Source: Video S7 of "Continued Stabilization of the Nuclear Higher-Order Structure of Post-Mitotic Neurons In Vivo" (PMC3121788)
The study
The authors compare how DNA is organised and anchored in nuclei of rat cortical neurons of different post-natal ages, with hepatocytes for comparison. Nucleoids are made by lysing cells or nuclei with detergent and high salt, which removes histones and leaves supercoiled DNA loops attached to a protein framework, the nuclear matrix.

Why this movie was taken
It is one of a set of clips applying the same assay to neurons and hepatocytes from rats of 0, 7, 80 and 540 days. This one shows a single nucleoid from a primary hepatocyte of an 80-day-old (adult) male Wistar rat, on a slide in 80 µg/ml ethidium bromide. The dye binds DNA and fluoresces (red-orange here); it also intercalates, which puts mechanical stress on the loops and their attachments. The matrix has no separate label. Single panel, epifluorescence, described as real time; the file has 20 frames. The methods mention 30 images at the shortest possible interval, so the exact timing of this file is unsure. Scale bar 5 µm (first frame).

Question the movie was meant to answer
How do the DNA and the nuclear matrix of an adult hepatocyte nucleoid respond to a high dose of ethidium bromide?

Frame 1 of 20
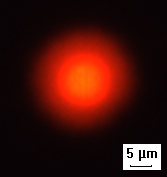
A hepatocyte nucleoid is what remains of the nucleus once detergent and high salt have stripped away membranes and histones: naked DNA loops still anchored at their bases to the nuclear matrix. In the living cell, these attachments divide the genome into topologically separate domains, where supercoiling can be held because the loop ends cannot rotate freely. Losing the nucleosomes leaves the loops negatively supercoiled. Each ethidium intercalation locally unwinds the helix, so in other nucleoids a rising dose first relaxes a closed loop, letting it spread, then winds it the opposite way and pulls it back in; nicked loops do not pull back (PMC1977490). At 80 µg/ml, the test is whether the loops and anchors withstand that torsion, or whether DNA breaks, detaches or drags the matrix apart.

At this moment the nucleoid is one coherent, nearly round body. Ethidium fluorescence is densest in a packed core about 8 µm across, where DNA lies within and around the presumed matrix, and fades through a halo about 9 µm deep, consistent with loops extending outward on all sides. The signal is saturated out to about 12 µm across, so that bright disc also includes the base of the halo. The deep halo means that many loops are already extended, perhaps because they are still relaxing or because some are nicked, though out-of-focus glow may exaggerate its depth. The matrix itself is unlabelled, so its integrity is inferred from the compact core.

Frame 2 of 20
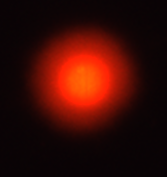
The loops are already spreading: within this single frame step the halo's faint rim moves out by about 0.3 µm on all sides, the outer halo brightens and the centre of the core dims by about 3%. The total DNA signal hardly changes, so DNA is being carried outward and not simply bleaching. The packed core keeps its 8 µm width, and no DNA has burst out or drifted free, so the anchoring framework shows no sign of giving way.

Outward movement at this dose is the opposite of what fully overwound, closed loops should do. The loops may still be on the relaxing side of the response, as dye reaches them and removes their negative supercoils, or some may be nicked, so that they swivel and unfurl without resistance. One step cannot separate these. Because the halo was already deep when recording began, spreading had probably started before the first frame.

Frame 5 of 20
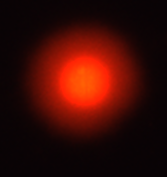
The loops keep unfurling at a steady rate: over three frames the halo's rim gains about 0.7 µm more on all sides, a little over 0.2 µm per frame. Meanwhile the centre of the core dims by about a tenth and the inner halo thins. The total signal drops by only a few percent, so most of this dimming is DNA moving outward, not bleaching. Focus drift is unlikely to explain it, because the core's edge keeps the same width and its internal texture stays distinct.

Closed loops overwound by ethidium should retract, so continued spreading suggests that many loops are not holding positive torsion. Strands are probably being nicked, since the light used to image ethidium-stained halos breaks DNA (PMC5526987); a nick lets the helix swivel and the loop unfurl. Dye still entering and relaxing negative supercoils is an alternative, and slipping anchors could also feed DNA outward. Swelling of the whole framework is less likely, because the packed core is no wider. The even, round expansion argues against a local rupture.

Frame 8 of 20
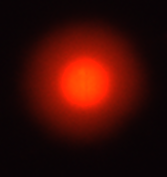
The nucleoid keeps unwinding outward: DNA has carried the halo's faint rim roughly another 0.7 µm in all directions, in small steps with no sudden release. The outermost zone gains signal while the centre of the core dims by a further 8% or so. Bleaching alone would dim both, so DNA is moving from the packed centre and inner halo to the periphery.

A single pool of already relaxed loops should slow as it reaches full length. Spreading at an almost unchanged rate fits loops being relaxed or nicked one after another, each unfurling in turn, though anchors letting go could look the same at this stage. The packed core stays round and close to 8 µm across, and its faint internal pattern persists, so the matrix, as far as DNA can report on it, has neither torn nor clearly swollen. No fragment has separated from the nucleoid.

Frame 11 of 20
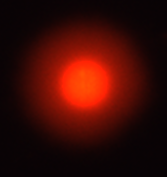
The loops are still unfurling, and the DNA already in the halo is thinning as it spreads. The halo's faint rim has crept out by about 0.55 µm, a little less than in the previous interval, while the zone just outside the core loses signal. Outward transport explains this better than bleaching, which would dim the periphery too instead of extending it. Gradual relaxation, probably as further loops are nicked, still fits, but so does slow release of loop anchors.

The core's centre dims by another 6-7%, so the packed region is also giving up DNA or losing the halo DNA that lies above and below it. Its width stays at about 8 µm: the bright disc appears to shrink only because thinning at the base of the halo pulls the saturated zone inward. The whole nucleoid drifts slightly, so no side of the core is being eroded. The core remains a single body with no gap or escaping strand, so the framework has apparently withstood the dye's stress so far, even as the DNA around it spreads.

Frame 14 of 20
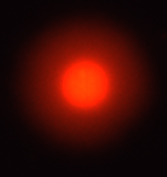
The loops are still relaxing outward, but the spread is slowing gently: the halo's faint rim has gained about half a micrometre, again on all sides, while the inner halo thins slightly. Slowing is what loops would do as they near full length with their bases still tethered. It does not prove tethering, however, because freed DNA spreading by diffusion also slows as it goes, and DNA at the rim is now so dilute that part of it may fall below detection.

The core's centre dims by another 5% or so, with little change in the nucleoid's total signal, consistent with slow continued DNA loss from the packed region plus slight bleaching. Its width stays near 8 µm and its faint internal pattern keeps the same arrangement, so the packed DNA is not being visibly reorganised, and the matrix holding it has probably neither torn nor collapsed under the dye's stress.

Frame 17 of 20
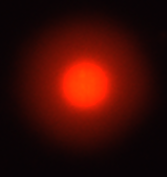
The nucleoid's loops are still spreading, now more slowly: the halo's faint rim gains about 0.35 µm, less than over the previous interval, and the inner halo keeps thinning by a few percent. This is deceleration, not yet a limit. Relaxed loops nearing full length on intact anchors would slow in this way, but so would freed DNA diffusing into a growing volume, so the shape of the advance cannot choose between them.

The core's centre dims by about 4%, a little less than before, while its width and round outline hold. Its internal pattern is fainter but similarly arranged. A small continued loss of packed DNA, with some bleaching, is enough to explain this. The DNA core shows no split or one-sided bulge, so the unlabelled matrix is probably still holding together. Whether the torsion has been released by nicks in the loops or by slipping anchors remains unmeasured.

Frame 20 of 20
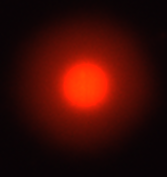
The nucleoid ends the recording in one piece, with its loops still creeping outward around a core that has kept its size but lost brightness. The halo's faint rim gains a further 0.35 µm or so, as much as in the previous interval, and the core's centre dims by about 3%. The spread has slowed to roughly half its early rate without reaching a plateau, so the final reach of the loops is not recorded.

Across the movie, DNA loosened gradually and evenly: the faint rim advanced about 3.5 µm while the core's centre lost about a third of its signal. Total signal fell by only about 8%, so most of that change is DNA moving outward. This fits loops losing torsion, probably through nicking, with many bases still tethered, but neither torsion nor strand breaks were measured, and gradual anchor release would also move DNA outward.

The core never split, burst or shed a visible fragment and stayed about 8 µm across, so this adult hepatocyte's matrix probably withstood the dye over the recorded period. Limited anchor loss or small tears in the unlabelled framework remain possible.

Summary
A hepatocyte nucleoid is histone-free, supercoiled DNA loops anchored to a nuclear matrix. Ethidium unwinds the helix: closed loops first relax, then overwind and should retract, while nicked loops swivel and stay extended (PMC1977490).

DNA was moving outward on all sides from the first frame step. The halo's faint rim advanced about 0.2-0.3 µm per frame through frame 8, slowed by frames 11-14, and was still creeping at about 0.1 µm per frame from 17 to 20, without a plateau. In all it gained about 3.5 µm. Real times are unknown.

The packed core stayed round and about 8 µm across while its centre lost about a third of its signal. Total signal fell only about 8%, so DNA redistribution, more than bleaching, explains the dimming. The bright disc that seems to narrow from about 12 to 10 µm is the saturated zone, which includes the base of the halo. The nucleoid also drifted about 1 µm as a whole. The likeliest account is progressive loop relaxation, probably helped by nicking, with many bases still tethered.

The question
The movie answers this partly. The DNA response is clear: the halo expands gradually and evenly (frames 1, 5, 11), then slows (frames 14, 20), without the net retraction expected of closed loops overwound by a high dose. Loop constraint is therefore probably being lost during the recording.

The matrix response is only inferred. The core stays single, round and of nearly constant width through frame 20, which argues against gross collapse. In the study's companion clips, the newborn hepatocyte's core disperses completely and the 7-day one breaks into pieces, so such failures are visible in this assay; the 80-day neuron's halo does not spread at all. This nucleoid keeps its core but loosens its DNA. Slipping anchors or partial loosening of the unlabelled framework remain possible, and one nucleoid cannot show how stable adult hepatocyte matrices generally are.

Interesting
1. The loops spread from the start, evenly in all directions, although the dose should retract closed loops. This could mean that light-driven nicks accumulate across many loops, since imaging light is known to break ethidium-stained halo DNA (PMC5526987). Moderately likely; continuing dye entry and relaxation is an alternative. Vary the light dose, add a radical scavenger, and compare pre-nicked nucleoids.

2. The core dims about as much as the inner halo yet keeps its width and pattern (frames 1 and 20). DNA may be leaving a framework that itself does not shrink or swell, while the remainder is held more tightly; in other work about 20% of rat hepatocyte nucleoid DNA resists limited DNase I because it is embedded in the matrix (PMC3037911). Low to moderate confidence, because halo above and below the core adds to its signal. Use unsaturated confocal imaging, and map the DNA left in the core.

3. The rim slows but does not stop. Tethered loops nearing full length would slow, but so would diffusing free DNA. Low confidence in either. Record longer in a wider field, compare the final rim with independently measured loop sizes, and label lamin to check that the framework stays intact.

